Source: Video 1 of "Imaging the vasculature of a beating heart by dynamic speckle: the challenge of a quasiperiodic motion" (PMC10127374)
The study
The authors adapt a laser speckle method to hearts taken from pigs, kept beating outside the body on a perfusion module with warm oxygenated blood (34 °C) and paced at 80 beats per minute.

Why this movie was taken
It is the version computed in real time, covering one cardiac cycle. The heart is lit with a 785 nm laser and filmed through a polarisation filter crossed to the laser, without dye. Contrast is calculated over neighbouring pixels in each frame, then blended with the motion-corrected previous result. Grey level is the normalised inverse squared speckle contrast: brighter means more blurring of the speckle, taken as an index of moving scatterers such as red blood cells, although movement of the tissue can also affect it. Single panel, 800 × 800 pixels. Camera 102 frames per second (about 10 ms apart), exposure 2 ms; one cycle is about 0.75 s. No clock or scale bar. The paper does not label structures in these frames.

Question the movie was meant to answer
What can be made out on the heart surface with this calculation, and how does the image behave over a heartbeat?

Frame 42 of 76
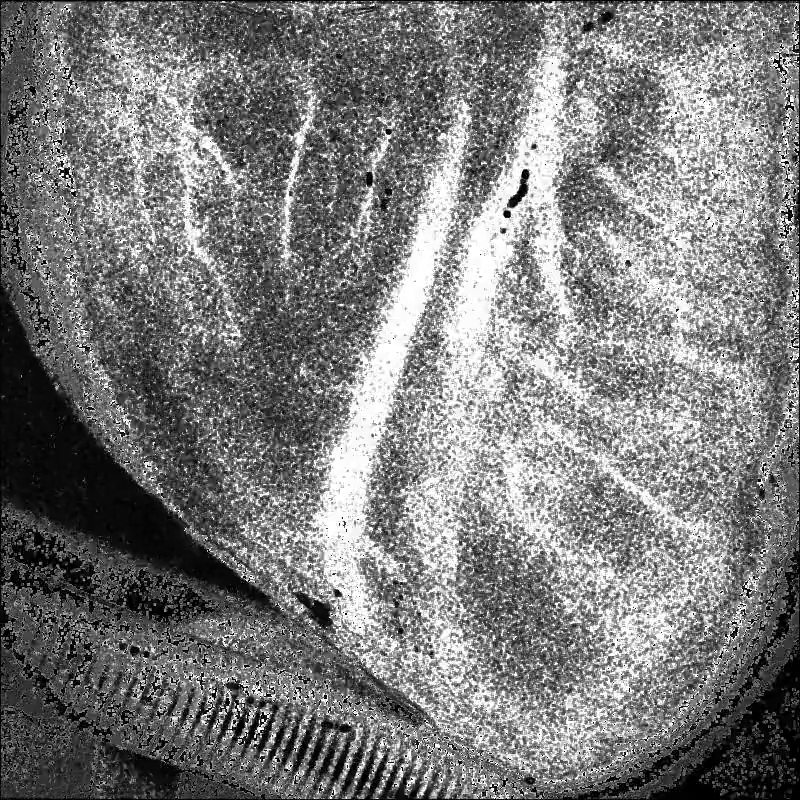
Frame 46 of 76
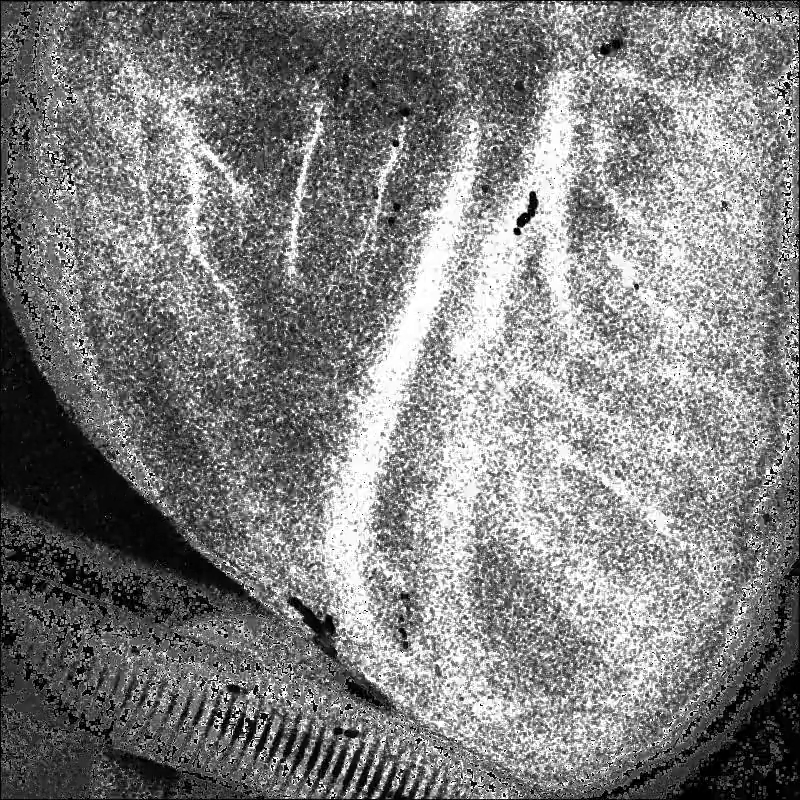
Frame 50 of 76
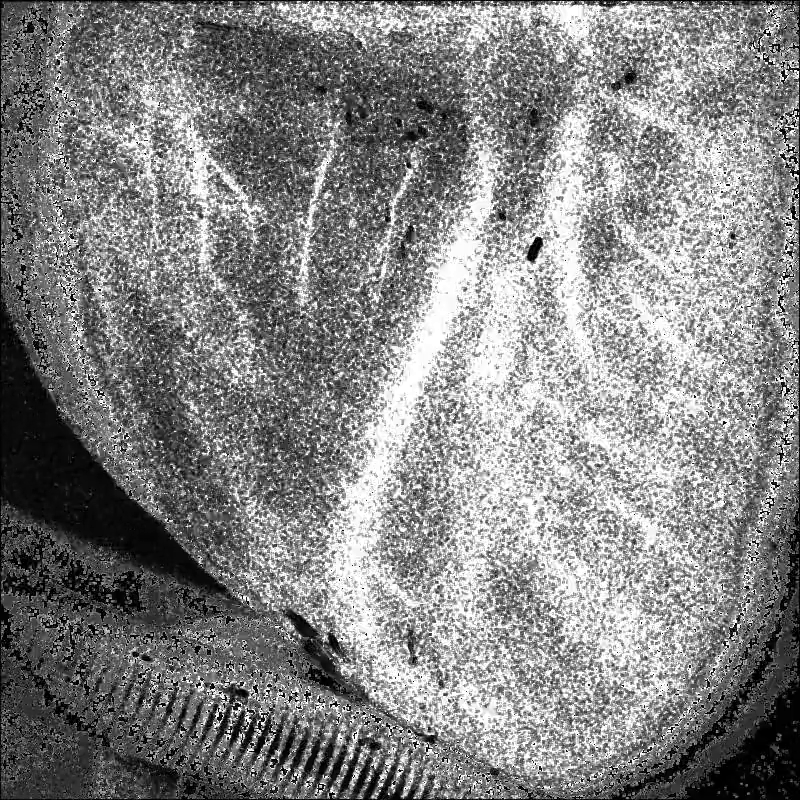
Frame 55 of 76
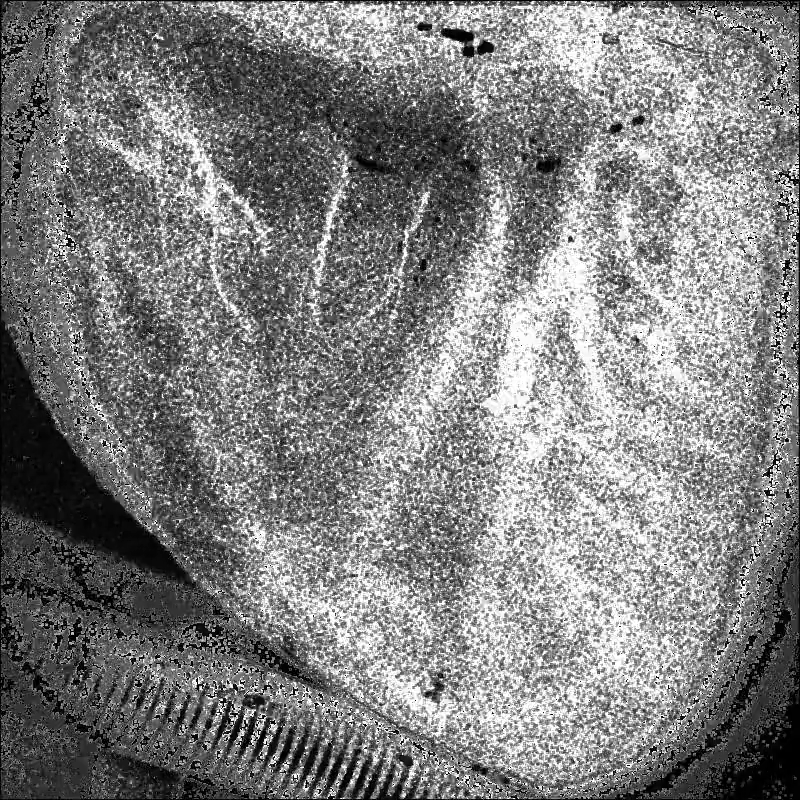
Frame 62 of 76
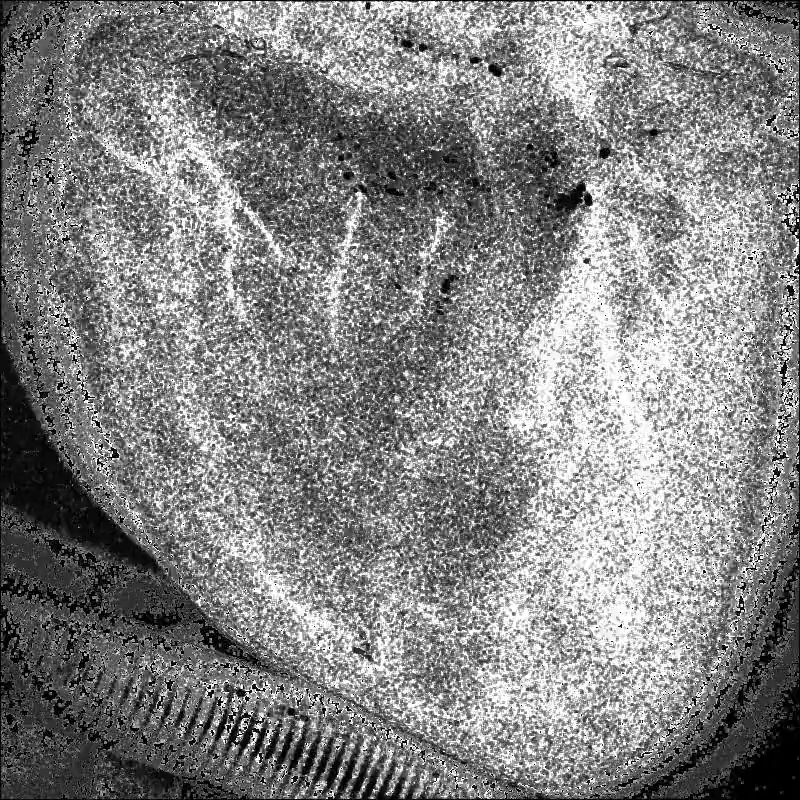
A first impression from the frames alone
One limb of the branching trunk drops out in early contraction and seems to refill from its apical part back toward the fork. Seen: at frames 46-48 this limb goes grainy just below the fork. At frame 50 a bright patch sits further along it, separated from the fork. At frames 52-55 the bright stretch extends until the limb rejoins the fork, while the long trunk is fading. Known: veins carry blood toward the base and are emptied by contracting muscle; surface arteries can dip in early contraction and recover as ejection raises aortic pressure. Inference: apical-first recovery would favour a vein filled by blood squeezed out of the wall. The early dip followed by systolic recovery could equally be arterial, which would weaken the notes' artery/vein assignment. Wall tilt near the fork, where surface glints also shift, could imitate the sequence.

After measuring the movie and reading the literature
A heart-surface vessel branch briefly dims during each beat
In one reconstructed heartbeat of one perfused pig heart, one of two branches of a surface vessel briefly loses its blood-motion signal and partly regains it, apex end first, but reflections and surface folding on the same branch mean this cannot be called refilling.

The claim needs flow direction, ECG or pressure timing, and beat-by-beat raw frames. None is available, so refilling of a vein by blood squeezed from the wall is untested. What follows concerns one limb of two, in one heart and one reference cycle.

On this paced, blood-perfused heart a forked surface vessel lies beside a long trunk. The limb nearest the trunk does drop out, in 2 of 2 movies. In Video 2 it loses 12-19% of its grey level, with minima at frame 47 at the tip and frame 50 near the fork, and half-recovery from frame 48 to 53. Its bright width nearly vanishes in the mid and distal stretch. Video 2 pools many beats without the running filter, so this is not one noisy frame. The one sister limb stays bright, and the long trunk fades later.

The apical-first order is weaker than it looks. In Video 1 the dip is 5-10%, and the stretch below the fork hardly recovers by frame 59. A wider glint margin lowers agreement in Video 2 to 83-88%. In the glint-free part the minima differ by one frame. Recovery is incomplete at the tip, and a second loss follows at frames 58-61. Loss as well as recovery starts at the tip, and the bright patch does not travel. One flank also dips. The proximal glint vanishes at frame 53, just as that stretch recovers, so tilt or folding passing along the limb could mimic the order. Against that, glints lay over the bright limb at frames 36-44, and the glint-free tip dips too.

Phasic arteries and veins are known. In open-chest dogs the anterior descending artery stops in mid-to-late systole while its companion vein flows from mid-systole and pauses at end-diastole (PMC3692435). The long trunk and limb fit that pairing, but identity and phase are inferred. Two facts resist it: a vein-wide pause should dim the sister limb, and the trunk above the fork dims in systole. Local narrowing or local optics must be added, and I cannot separate them.

The source paper shows frames 14, 45 and 60, which skip the event, and leaves quantification and 3D curvature to future work. Figures 1, 4 and 5 (setup and diagrams) were not opened.

Judgement: dropout confirmed; apical-first recovery clear in one of two calculations of the same cycle; mechanism open. What is left as new is only the spatial detail.

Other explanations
1. Surface tilt, epicardial folding or fat sliding over the limb (about 40%). For: the proximal glint goes at f53 as that stretch recovers and a mid-limb glint goes at about f48, the same order as recovery; dark streaks and a flap lie beside the limb at f46-53; confinement to one limb; one flank dips at the same time. Against: glints already lay over the bright limb at f36-44, and the essentially glint-free distal segments still dip by 12-19% in Video 2.

2. Arterial early-systolic dip with recovery in ejection (about 10%). For: the dog LAD shows a brief negative then positive wave in early systole. Against: the limb stays visible at f54-60 while the long trunk loses its signal; a 30 ms delay over this short length is slow for an arterial pulse wave (inference).

3. Processing artefact (about 5%): flow-warp error, mixing of beats, clipping. Against: two different calculations show the dropout and the sister limb does not. Mixing of dark edges during fast motion in Video 2 is not excluded.

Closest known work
PMC3692435 (opened), the nearest: Doppler of LAD and anterior interventricular vein in 6 open-chest beagles. Same: LAD stops in mid-to-late systole; vein pauses at end-diastole and flows from mid-systole; vascular waterfall in epicardial veins offered as a possible cause. Differs: velocity at one site, dog, no one-limb loss or order along a vessel; with RV pacing the vein instead flows from early systole with a negative diastolic wave. Left as new: only the spatial detail, one limb of two, tip before fork.

PMC8919076 (opened): model; coronary veins have systolic and diastolic forward flow separated by brief reversal. No surface pattern.

PMC10821768 (opened): speckle flow imaging of heart vessels in arrested rabbit hearts; no cardiac-cycle behaviour.

PMC10895051 (abstract in search only, not opened): speckle perfusion imaging in mouse hearts.

PMC10127374 (opened): the source.

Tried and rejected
- Dense optical flow computed but not used for measurement, because glints move separately from tissue; hand landmarks with jitter used instead.
- Single-frame noise: rejected, two calculations show the dropout.
- Glint pixels alone: rejected for the distal limb, not for the limb near the fork.
- Global fading: rejected, the sister limb does not dip.
- A travelling bolus: not supported, the bright patch stays on one stretch and loss also begins at the tip.
- My earlier statement that both movies equally support apical-first recovery: withdrawn; Video 1 does not show clear recovery near the fork.
- Literature searches (PubMed Central only) found no report of this one-limb sequence.

